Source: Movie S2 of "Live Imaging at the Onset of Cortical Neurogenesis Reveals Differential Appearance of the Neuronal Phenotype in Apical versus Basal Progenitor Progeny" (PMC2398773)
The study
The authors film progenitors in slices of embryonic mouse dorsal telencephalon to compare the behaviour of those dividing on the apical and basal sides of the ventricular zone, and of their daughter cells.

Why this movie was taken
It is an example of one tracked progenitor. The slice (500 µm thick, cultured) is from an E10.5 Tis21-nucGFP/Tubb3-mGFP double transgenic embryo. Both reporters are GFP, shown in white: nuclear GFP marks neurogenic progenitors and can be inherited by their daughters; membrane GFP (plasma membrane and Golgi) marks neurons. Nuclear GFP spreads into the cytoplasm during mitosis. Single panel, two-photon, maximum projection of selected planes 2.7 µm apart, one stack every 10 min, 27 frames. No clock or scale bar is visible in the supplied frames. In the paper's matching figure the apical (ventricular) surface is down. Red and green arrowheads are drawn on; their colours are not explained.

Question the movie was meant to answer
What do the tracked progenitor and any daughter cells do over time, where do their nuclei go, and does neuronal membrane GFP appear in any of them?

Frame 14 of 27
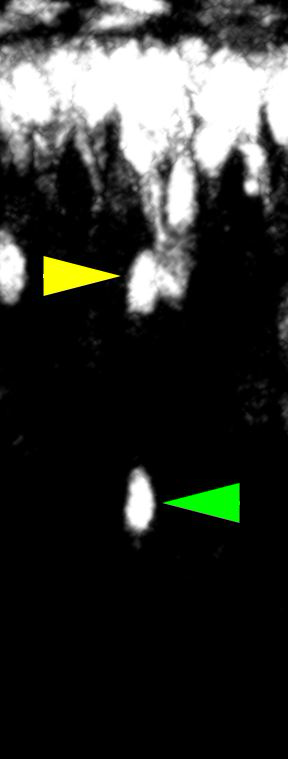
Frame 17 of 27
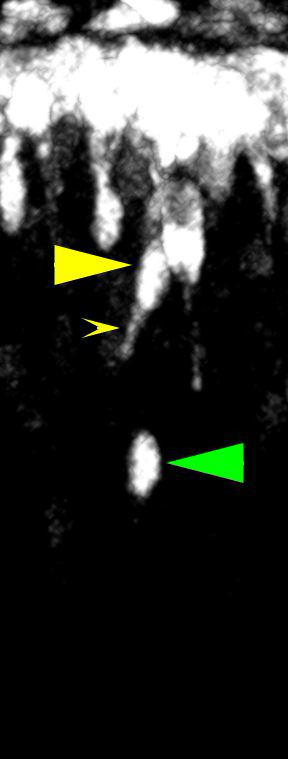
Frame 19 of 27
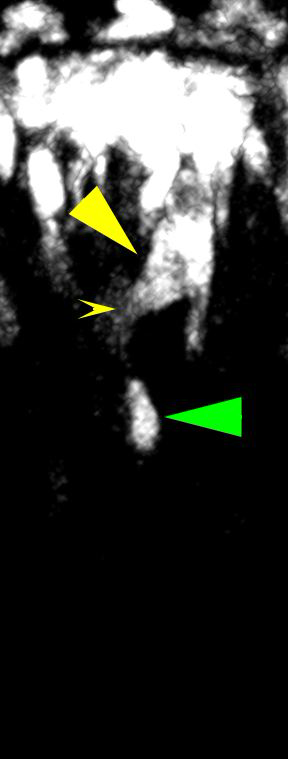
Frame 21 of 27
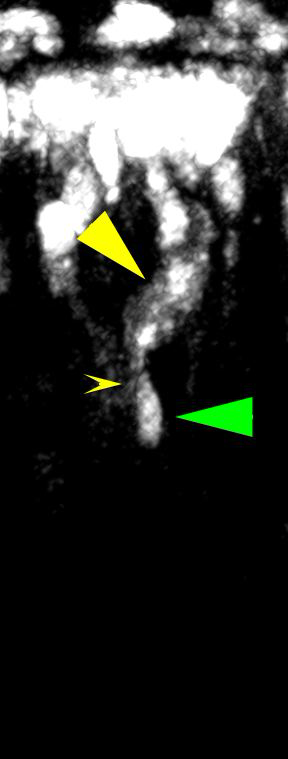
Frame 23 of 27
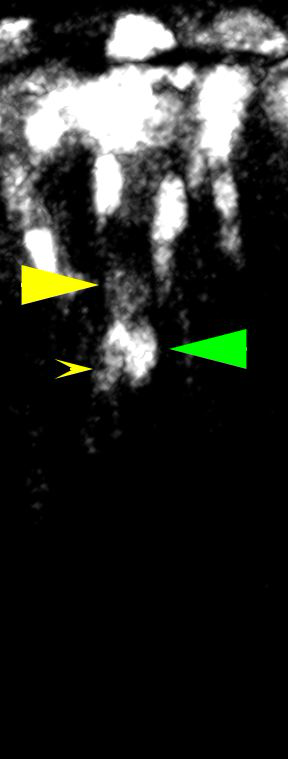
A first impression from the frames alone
The cell marked as the neuronal sister may have been swapped with an overlapping neuron. Frames: a meshed body with a basal process appears against the basal sister at frame 14, when that sister is still a solid bright oval. The two merge at frames 18-19. When they separate at frames 20-23, the marked body is dim and meshed with no bright nucleus, while a compact bright oval lies just basal to it. Inference: the bright oval could be the real sister, its nucleus having moved basally, and the marked body could be the overlapping neuron. If so, neither sister would be shown to switch on Tubb3-mGFP. The alternatives are that the sister's nucleus left the sampled planes or lost its reporter. The apical process seen at frame 17 on the still solid oval favours the authors' track, so the case stays open.

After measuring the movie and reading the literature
A neuron's identity blurs when two cells overlap
In one film, a newborn cell called a neuron is covered by another neuron in the flattened image, so the cell labelled afterwards may not be the same one, and only one clear frame before that ties the neuron-like process to the newborn cell.

The deciding test, retracking through single focal planes, cannot be run because only projections exist. What follows concerns one cell in one movie.

A dividing progenitor in early mouse cortex leaves two daughters. The basal one is presented as a new neuron because membrane GFP appears in its process. Was it swapped with a neuron lying over it?

The overlap is real. A meshed body comes against the sister at frame 14: signal beside her rises from 39 to 147 while she stays near saturation. At frame 17 two cells are separable, a solid oval and a neighbour with a dark nucleus and bright cap. They fuse at 18-19. Afterwards the marked body is dim (90-140), and a compact bright oval lies basal to it. The apical sister stays at 192-249, so bleaching alone is not the reason.

One part of the first reader's account is weaker. The marked body is not empty: it holds a bright spot of 650 pixels at frame 20, against 730 for the apical sister in the same frame. It may be a nucleus or Golgi.

The stronger inference, that neither sister was shown to become a neuron, is not established. At frame 17 the oval carries a continuous tail, separate from the neighbour's. The printed figure for that time uses different planes in its upper part and shows oval and process without the bright neighbour. But this is one time point. A continuous tail is found in 1 of 4 frames 14-17; the tail at 140 min is a detached spot; shorter tails had appeared under both daughters earlier.

The basal oval is not a convincing lost sister. Similar ovals lay near that column in 5 of 9 earlier frames, one of them while the sister was separately visible, and none is visible there in the printed 180 min panel.

The legend and caption say the cell could not be followed after 170 min, yet the movie keeps arrowheads on a body until frame 24, or 220 min. True rapid loss of nuclear GFP is unlikely: 2 of 2 daughters in Movie S1 keep bright nuclei, though the display is clipped and their mother was a basal progenitor.

So identity is open after frame 17, with the same cell and another neuron about equally likely. The authors stopped scoring at onset, so that later uncertainty does not alter their counts. I put the chance that the onset process itself was the neighbour's at about 22%; that would change 3 of 79 divisions to 2. The cause is untested, and nothing here extends to other divisions.

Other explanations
Marked body at frames 20-24, exclusive: (a) same sister, nucleus out of the chosen planes or present as the small bright spot, about 45%. For: the authors state movement perpendicular to the plane; a left tail lies under the left body at 19-20; the spot is near the green sister's size at frame 20 (650 v 730 px). Against: large change in 30 min. (b) another neuron, about 45%. For: dim hollow look (90-140) resembles the meshed neuron at 14-16 (86-147). Against: tail position at 19-20. (c) true fast loss of nuclear GFP, about 10%. Against: 2 of 2 S1 daughters keep nuclei, though clipping hides modest decline and they are basal-progenitor daughters. Within (b): the compact basal oval is the sister, about 15%. For: nucleus-like brightness; required basal speed is within that of frames 3-6. Against: a similar oval sat at (180,191) in frame 14 with the sister separately visible; nucleus-like ovals near x 179-197 in 5 of 9 frames 9-17; not visible in the Fig. 4B 180 min panel. Also within (b): the process at 140-150 min was already the neighbour's, about 22%. For: timing, detached spot, 1 of 4 frames. Against: two separate tails at frame 17. Bleaching or display scaling alone: contradicted by the green sister.

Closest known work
Nearest is the source, PMC2398773 (opened): same cell; reports loss of the track after 170 min and mixed optical sections. Left as new: the overlapping neuron from frame 14, the one-frame support for a continuous process, and the arrowheads that outlast the stated track. PMC13106940 (opened): identity switching as a general tracking failure; not this tissue or dataset. PMC11098750 (search result only, not opened): live/fixed correlative fate mapping. PMC365763 (earlier Tis21-GFP study, recalled) could not be opened. Five searches found no re-examination of this movie.

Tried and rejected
Horizontal seam search in frames 14-27: none found, but black background makes it weak and it had no positive control. Shift correlation to date plane changes: no unique break at 16-17. Automatic window beside the yellow arrowhead: contaminated by the neighbour at 17-21, replaced by hand ellipses. Tail measure at frame 4 under the basal daughter: contaminated by the sister below, not used. My first statement that the marked body has no nucleus-sized oval was withdrawn, because the frame 20 spot is close to the green sister's area.

